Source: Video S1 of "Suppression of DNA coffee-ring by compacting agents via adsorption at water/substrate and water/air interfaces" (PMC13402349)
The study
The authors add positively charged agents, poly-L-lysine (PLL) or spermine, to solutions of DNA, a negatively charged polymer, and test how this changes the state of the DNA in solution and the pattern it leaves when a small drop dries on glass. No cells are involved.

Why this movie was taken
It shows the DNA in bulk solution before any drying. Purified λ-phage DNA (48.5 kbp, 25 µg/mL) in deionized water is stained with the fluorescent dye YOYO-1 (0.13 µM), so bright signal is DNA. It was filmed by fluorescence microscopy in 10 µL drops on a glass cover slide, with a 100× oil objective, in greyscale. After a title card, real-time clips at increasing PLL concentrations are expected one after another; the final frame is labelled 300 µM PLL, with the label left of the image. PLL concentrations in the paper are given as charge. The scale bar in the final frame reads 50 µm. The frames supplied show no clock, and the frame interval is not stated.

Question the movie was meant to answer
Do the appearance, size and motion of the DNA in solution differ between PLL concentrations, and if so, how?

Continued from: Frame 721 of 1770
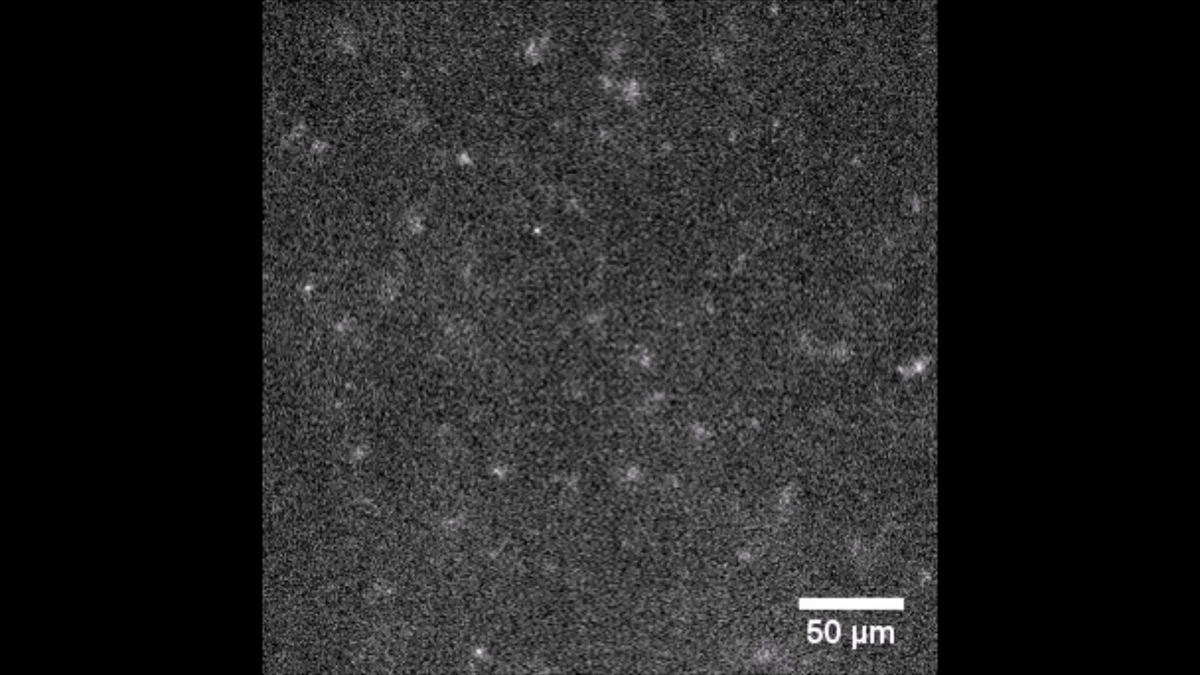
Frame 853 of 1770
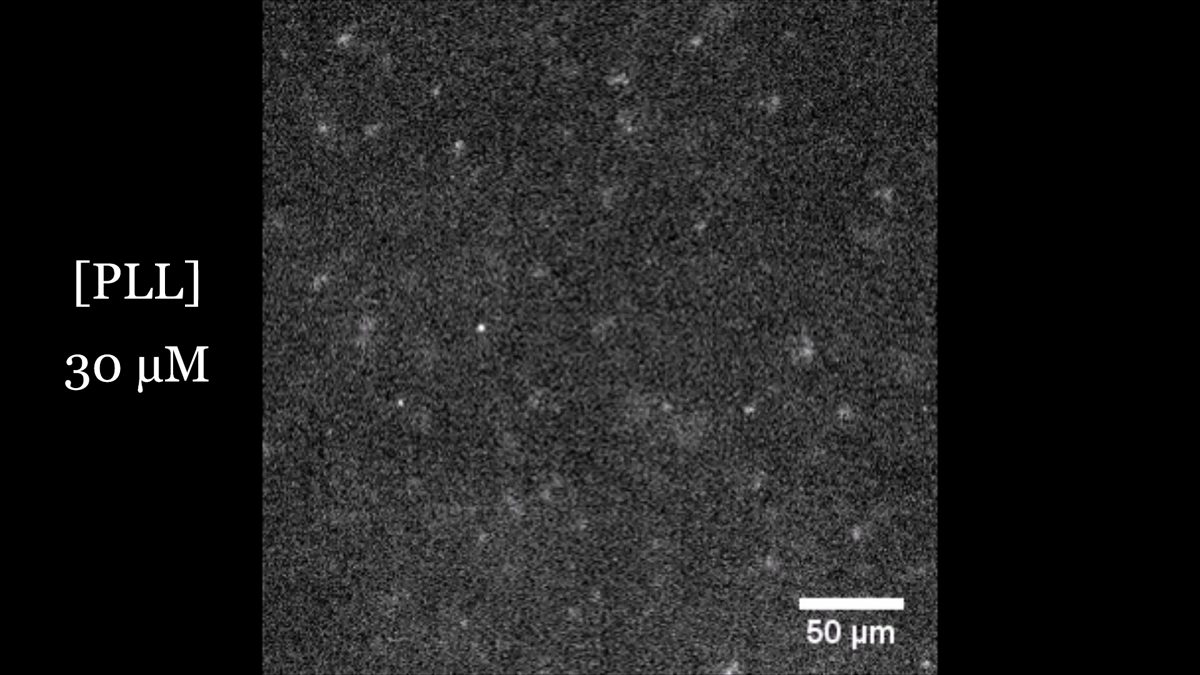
At 30 µM PLL, which the label now confirms, the DNA is still mostly loose and fluctuating, with a minority of small, sharp particles much as at 10 µM. The patch near the left edge is a loose coil or cluster: it stays roughly in place, draws into a bright spot, then opens into a diffuse patch. The DNA pattern also loses its likeness to itself about as fast as without PLL, so most visible DNA still moves and reshapes like uncollapsed coils.

Some tight spots behave differently. One right of centre stays small and bright for about 50 frames while wandering roughly 20 µm on the doubtful scale bar, which is what a collapsed chain or several chains packed together would do. Most others can be followed only briefly, as expected of small particles moving in and out of focus, so I cannot say whether they too stay compact. Several appear together mid-interval, but their number varies greatly between views.

With charge for only about 40% of the phosphates, PLL probably binds unevenly, neutralizing some chains and leaving others nearly bare. Short fragments would look similar. Spots of this size are no more numerous than at 10 µM, so I see no clear increase in condensation yet. No large aggregates appear.

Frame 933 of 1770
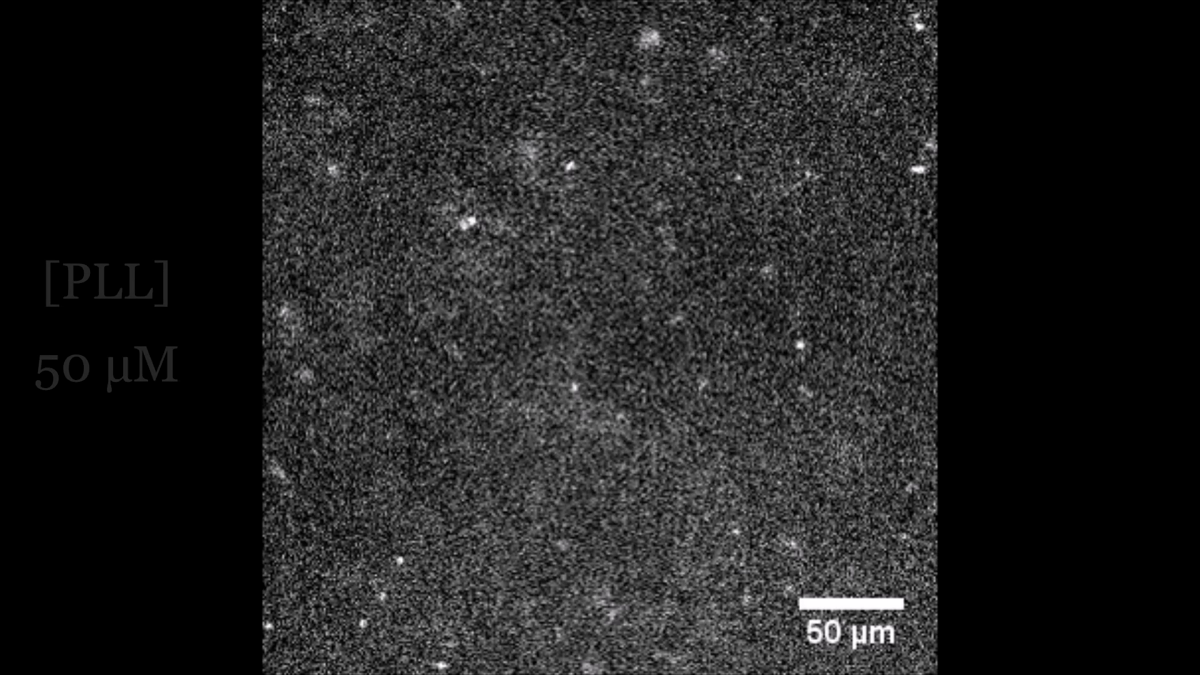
At 30 µM PLL, the DNA remains split between loose coils and tight particles until its label fades. The ragged patch right of centre holds its place throughout, repeatedly gathering and spreading, so thermal motion still reshapes that coil or cluster. Tight spots shift between views, although what may be one particle at the upper left reappears equally sharp near the same ragged patches. That modestly supports stable collapse, but its identity is uncertain because it drops out of focus once.

A new 50 µM sample then begins, with PLL charge for about two-thirds of the phosphates. It shows a dozen or so small, sharp spots alongside diffuse patches, with few clear strands. More chains have probably collapsed as PLL neutralizes and bridges their segments, though loose DNA persists. Two spots left of centre touch, and one at the right edge is elongated. PLL could be joining particles, but chance overlap or movement during exposure would look similar. Contrast is harsher here, so brightness is no guide, and motion cannot be judged yet.

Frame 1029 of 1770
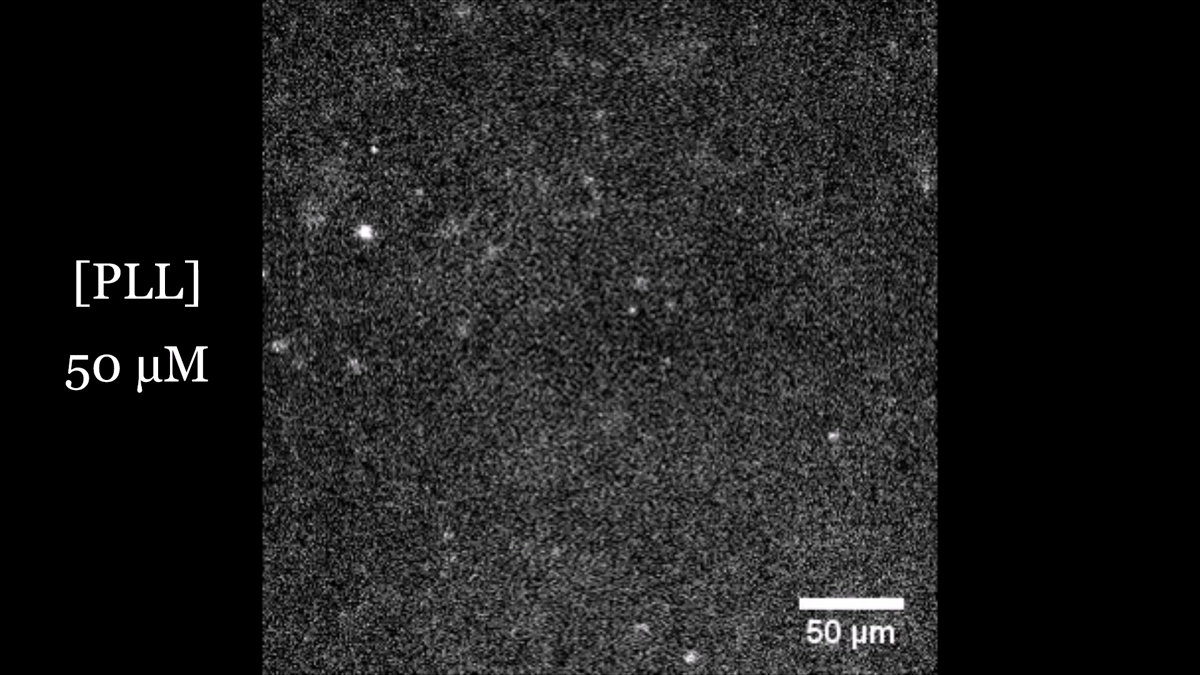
At 50 µM PLL, the visible DNA moves faster than in any earlier sample, which suggests that small collapsed particles now outweigh loose coils. At 30 µM, the fine DNA pattern six frames apart kept over half of the likeness it had three frames apart; here it keeps about a third. Loose coils change slowly as a whole, whereas collapsed chains meet less drag and diffuse quickly through a thin focal plane. The sharp spots fit this: they are scattered in every view, are narrower on average than at 30 µM, and can be followed only briefly, so I can't confirm that any one stays compact. Their number rises and falls without a trend, so collapse isn't visibly progressing during the clip.

Some loose DNA remains. Near the left edge, a patch keeps its place while curving, lengthening and breaking into brighter spots. It is probably a loose coil or small cluster still bent by thermal motion, perhaps tethered to the glass. The touching pair is soon lost, so lasting joining by PLL isn't supported.

Towards the end, a dim patch at the upper left turns into an unusually bright, broad spot, blurs, and is bright again in the last view. PLL may have bridged several chains there, but a single dye-rich particle moving through focus could look similar.

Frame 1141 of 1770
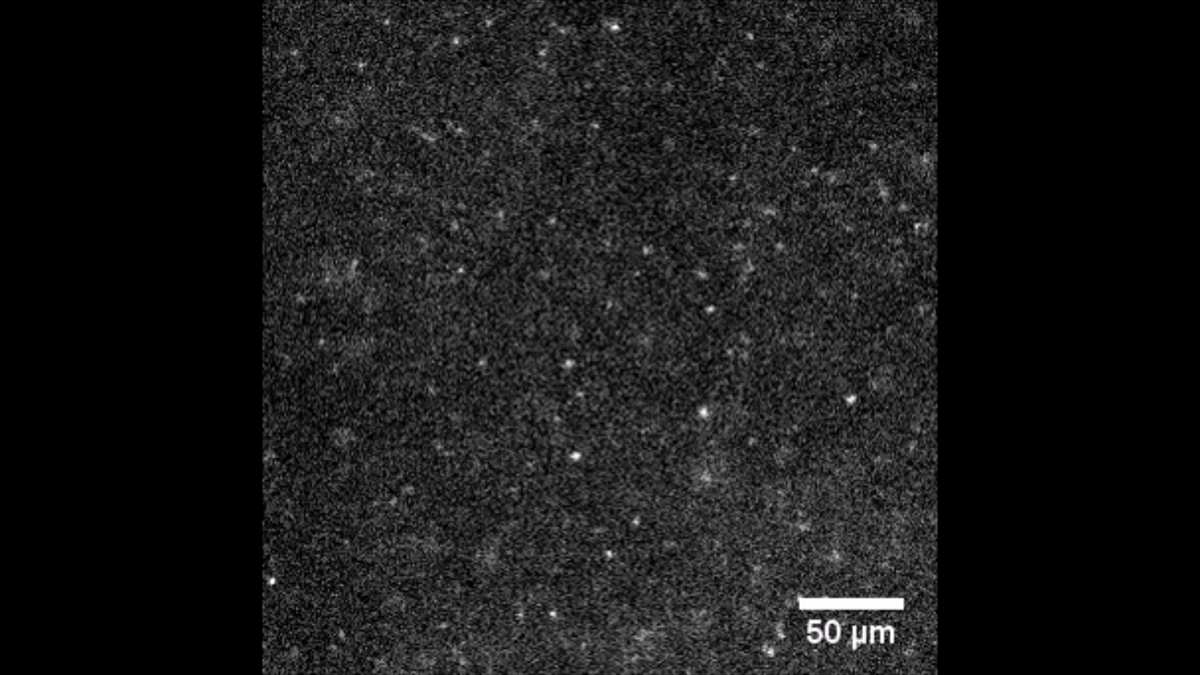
At 50 µM PLL, the DNA stays a mixture dominated by fast, small particles to the end of its clip. The unusually bright spot at the upper left is sharp and round at first, fades into a broad, dim disc, and later a sharp spot reappears close by, with a similar bright neighbour. Repeated passage through focus fits this best, because a bright compact object would look like a dim disc when above or below the focal plane. It could hold several chains bridged by PLL. A loose cluster that gathers and spreads is also possible, since it sometimes looks ragged, and particles may have swapped places between views. Other small sharp particles still change places between views, as expected of mobile collapsed chains.

The movie then cuts to what is probably the next sample, still unlabelled. Several dozen small, sharp spots are scattered through it, about three times as many as in a typical 50 µM view, with only a few diffuse patches and short streaks. If PLL charge now approaches or exceeds the roughly 76 µM phosphate, most repulsion would be gone and many more chains could collapse, and I see no large aggregates. The darker, smoother background may also reveal fainter particles, so the size of the increase is uncertain, and one view cannot show whether they stay compact.

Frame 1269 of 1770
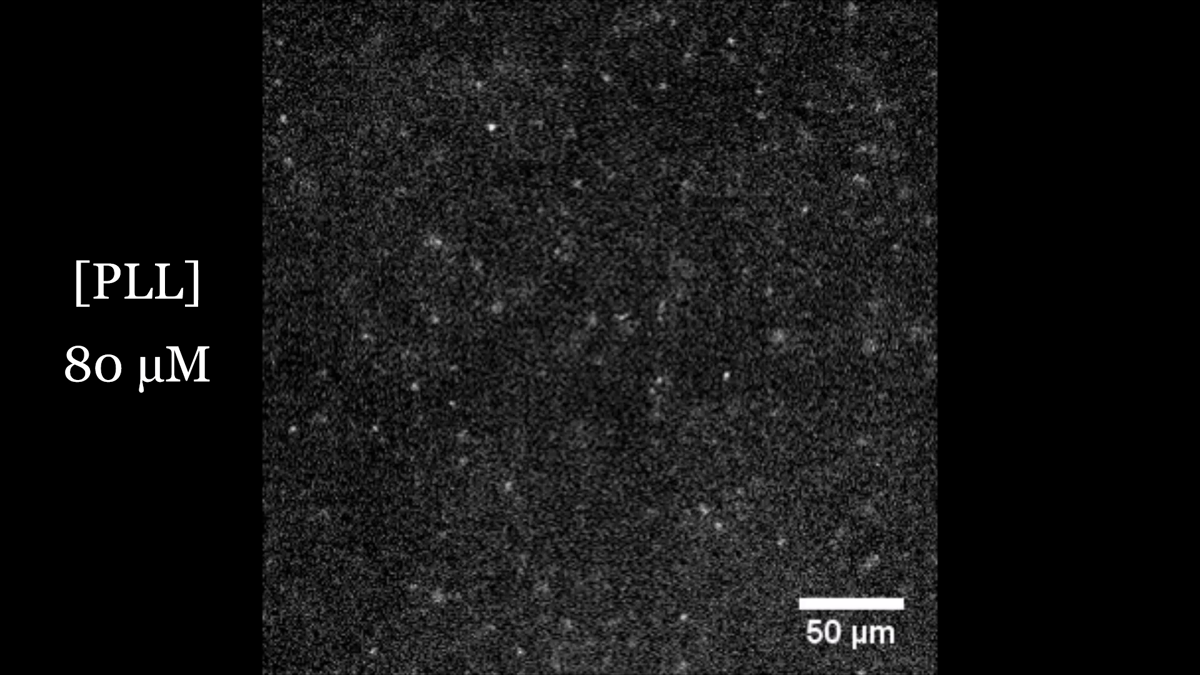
At 80 µM PLL, now confirmed by the label, most visible DNA is in small, compact particles. PLL charge roughly matches the 76 µM phosphate, so repulsion should be largely cancelled and chains can be drawn together. About seventy sharp spots appear in each view, the narrowest of any sample so far, while only occasional ragged patches or streaks remain, so some DNA is probably still loose. Their number fluctuates without a trend, suggesting that most condensation preceded filming.

The particles are mobile. One near the left edge can be followed for about 45 frames, still compact after moving some 15 µm on the doubtful scale bar, but most are lost within a few frames. The DNA pattern changes faster than at 50 µM, and much faster than at 30 µM and below, which fits rapid diffusion of small particles through focus. The average displacement is near zero, so flow isn't carrying them.

Near-neutral complexes often aggregate, yet no large clumps appear. I earlier wrote of chains collapsing, but whether each particle is a single chain is not established: dozens of spots are far fewer than the expected molecules, so each could hold several chains, or dimmer particles could go undetected.

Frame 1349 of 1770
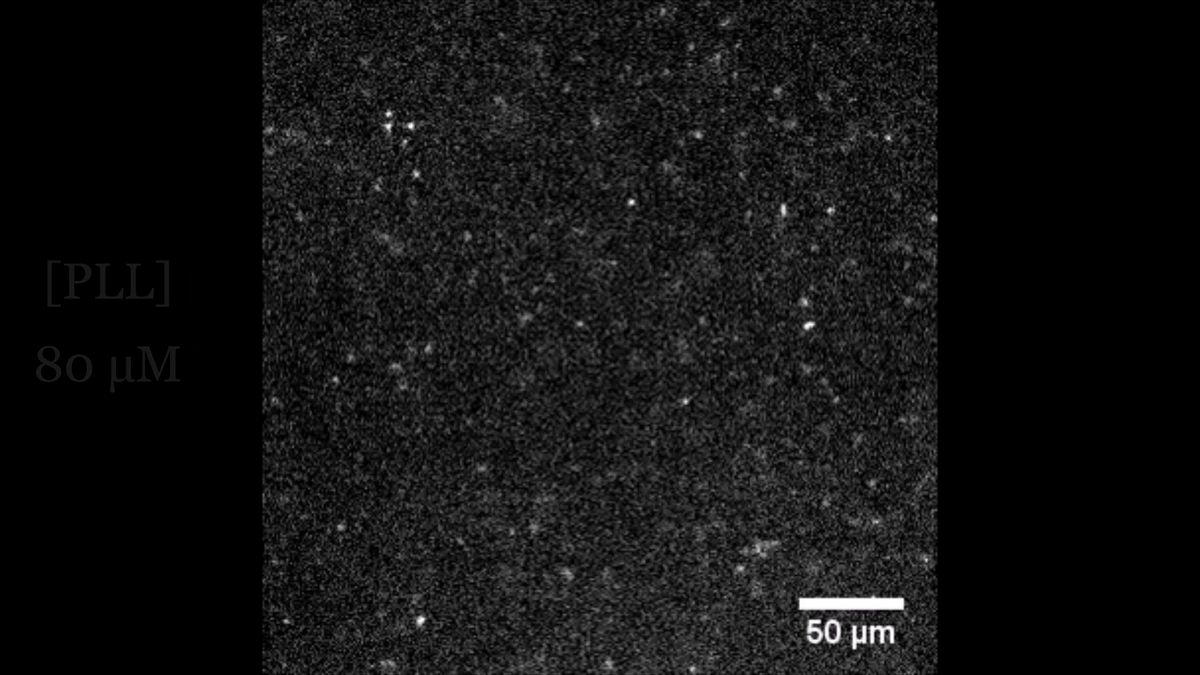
At 80 µM PLL, the DNA stays mostly in small, mobile, compact particles until its label fades, with no progressive clumping. Sharp spots fill every view, but their number rises and falls, and most are lost within a few frames, as expected of collapsed DNA diffusing through a thin focal plane. One near the lower edge is an exception. It starts as a diffuse disc, comes into focus as a small bright spot, and can be followed for nearly the whole interval, blurring only briefly as it wanders. At lower PLL, coils opened again over similar spans, so this lasting compactness supports real collapse, probably with PLL holding the DNA together. The particles show no shared drift, so flow isn't needed to explain their motion.

At the end, bright particles gather at the upper left. Two nearly touch a few frames before the last view, where three separate spots lie close together. Near charge balance, weak repulsion could let PLL bridge particles that meet, but these don't visibly stay joined, so chance proximity fits at least as well.

A ragged patch about 15 µm wide at the lower right could be DNA that is still loose or a small loose cluster, so condensation may be incomplete even at this ratio.

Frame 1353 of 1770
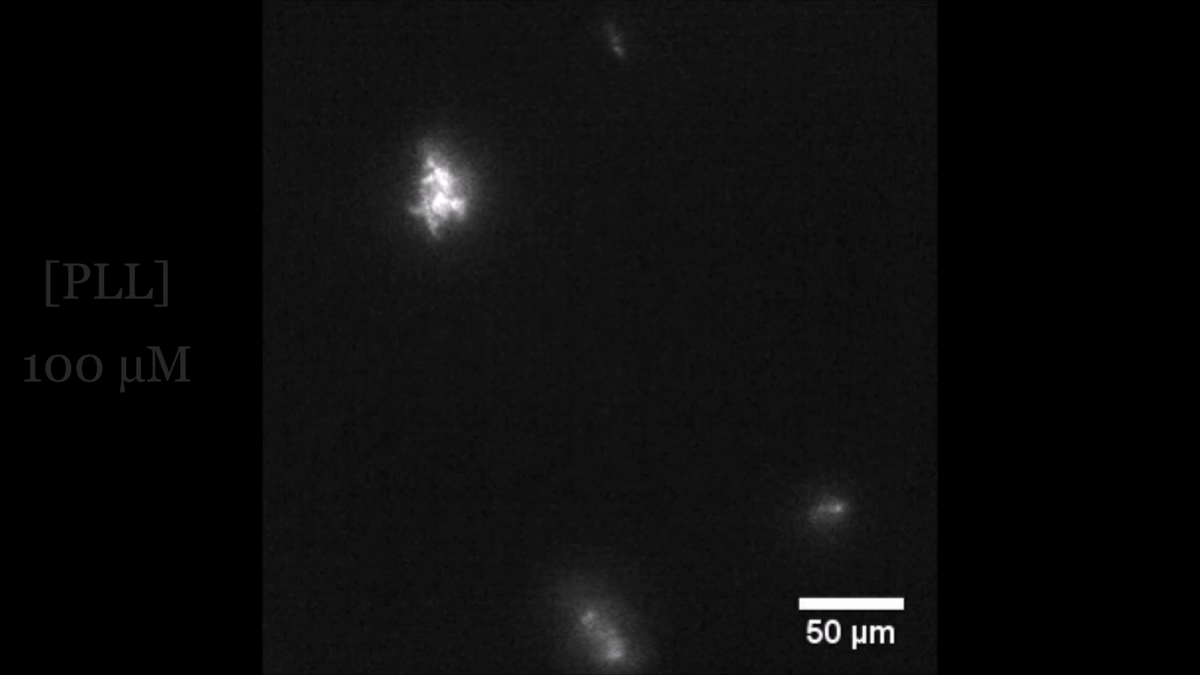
At 100 µM PLL, DNA forms large, multi-molecule aggregates, a sharp change from the small separate particles at 80 µM. This is a new sample, so their assembly was not filmed. The brightest aggregate spans about 45 µm on the doubtful scale bar and has a ragged, branched outline. Another lies at the lower edge, with two smaller ones elsewhere, and their haloes suggest depth beyond the focal plane.

PLL charge is now about 1.3 times the phosphate. With repulsion largely cancelled, PLL can bridge particles that collide. The branching suggests they stick on contact without fusing or rearranging, as in a solid precipitate rather than liquid droplets, which would round up. In other work, double-stranded DNA with PLL often precipitates this way.

No small particles are visible between the aggregates. The aggregates may have gathered them up, but contrast set for such bright objects could hide dim DNA. The aggregates keep shape and place over these few frames, too briefly to judge mobility.

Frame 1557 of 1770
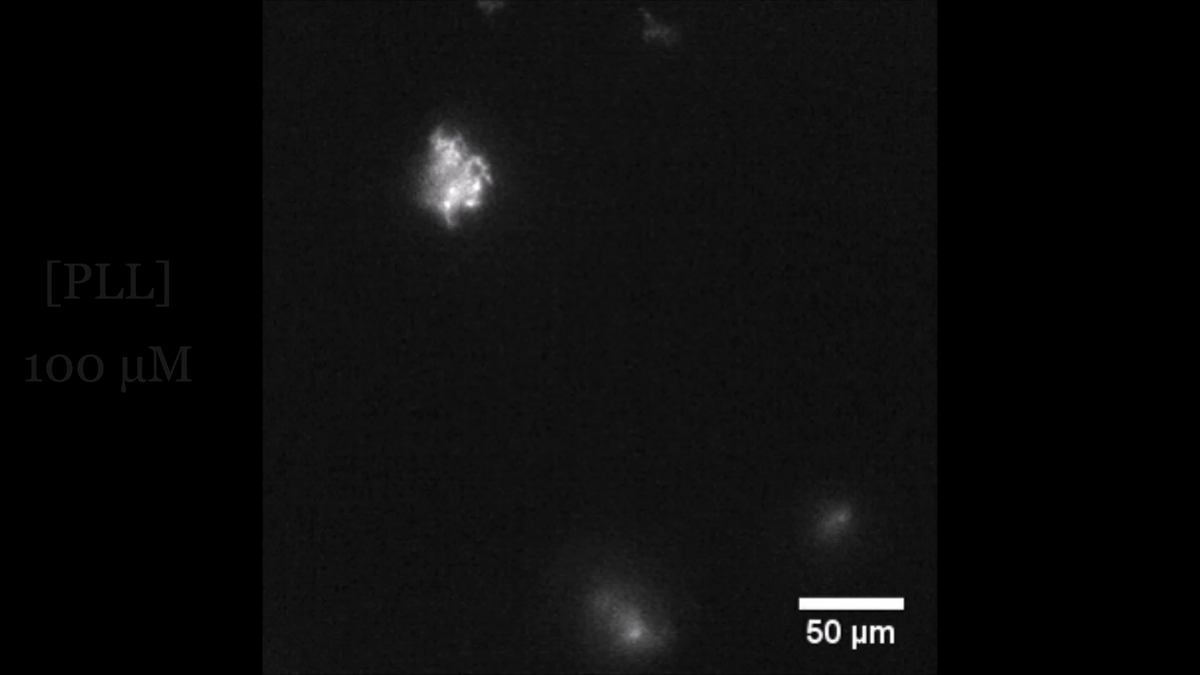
At 100 µM PLL, the DNA aggregates stay large and slow to the end of their clip, as the label fades. Unlike most particles at 80 µM, each can be followed from view to view, because objects this size meet far more drag. They still wander, by about 5–20 µm on the doubtful scale bar. Much of this is shared, including a brief shift one way and back, so weak flow or stage movement probably contributes more than Brownian motion.

The brightest aggregate keeps its upper arm and branched texture, but from mid-interval a lobe on its right, earlier just a haze, sharpens into strands that form a small loop. Slow tumbling or a change of depth explains this best, though slight flexing is possible. It neither rounds up nor loosens, which supports a solid network held by many PLL bridges. The smaller aggregate at the lower right blurs and sharpens again, as expected if it moves through focus.

The aggregates don't touch or merge, so growth isn't seen here. The solution between them looks empty. A search that finds about seventy particles per view at 80 µM finds almost none here that last, and it should still see them at this contrast if the camera noise is similar. Nearly all the bright small particles have therefore probably been gathered into aggregates. Another aggregate enters at the top edge.

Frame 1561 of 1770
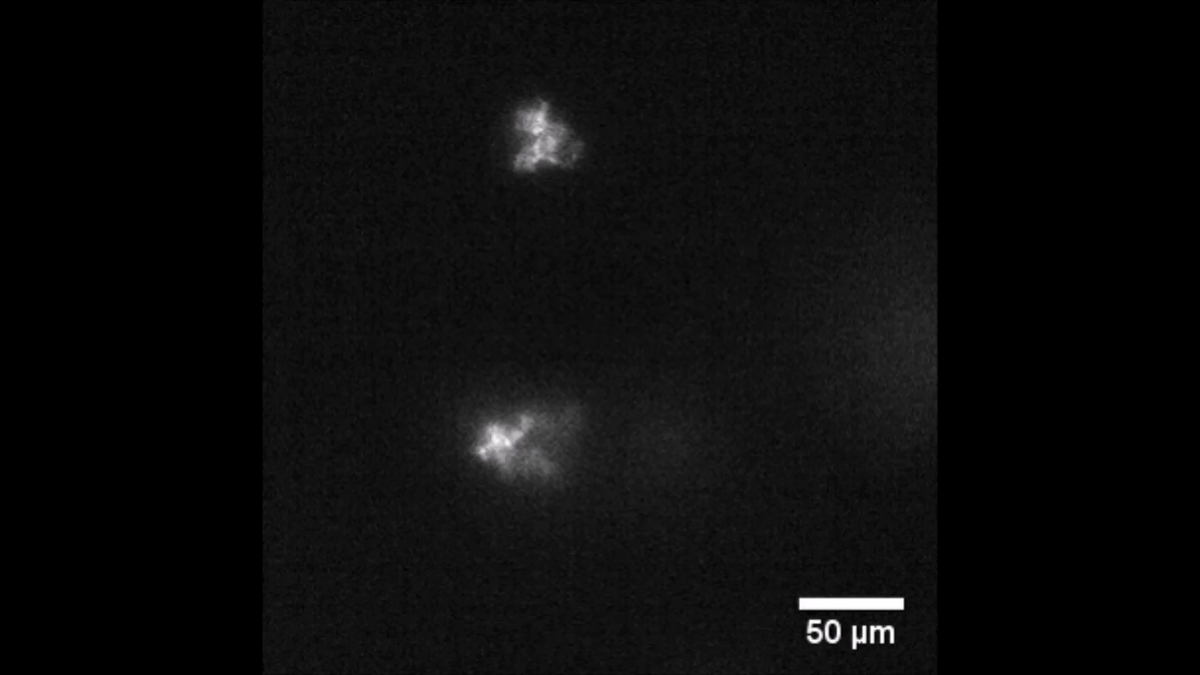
DNA in what is probably the last sample, 300 µM PLL, is again in large aggregates. The movie has cut to different DNA and no label has appeared, so the concentration is inferred from the label expected on the final frame. At 300 µM, PLL charge would be about four times the phosphate. In other work, such an excess can reverse the charge of complexes and redisperse them, a possibility I raised at the start. This view doesn't favour it: two ragged, lobed aggregates span about 35 and 50 µm on the doubtful scale bar, and no small particles are visible, though dim ones could be hidden.

Excess PLL may coat the aggregates while its many bridges keep the DNA inside trapped. Their irregular outlines still suggest a solid network rather than droplets. The lower aggregate is sharp on one side and hazy on the other, so it probably extends in depth, and a broad glow at the right edge is probably another, far out of focus. Motion can't be judged yet.

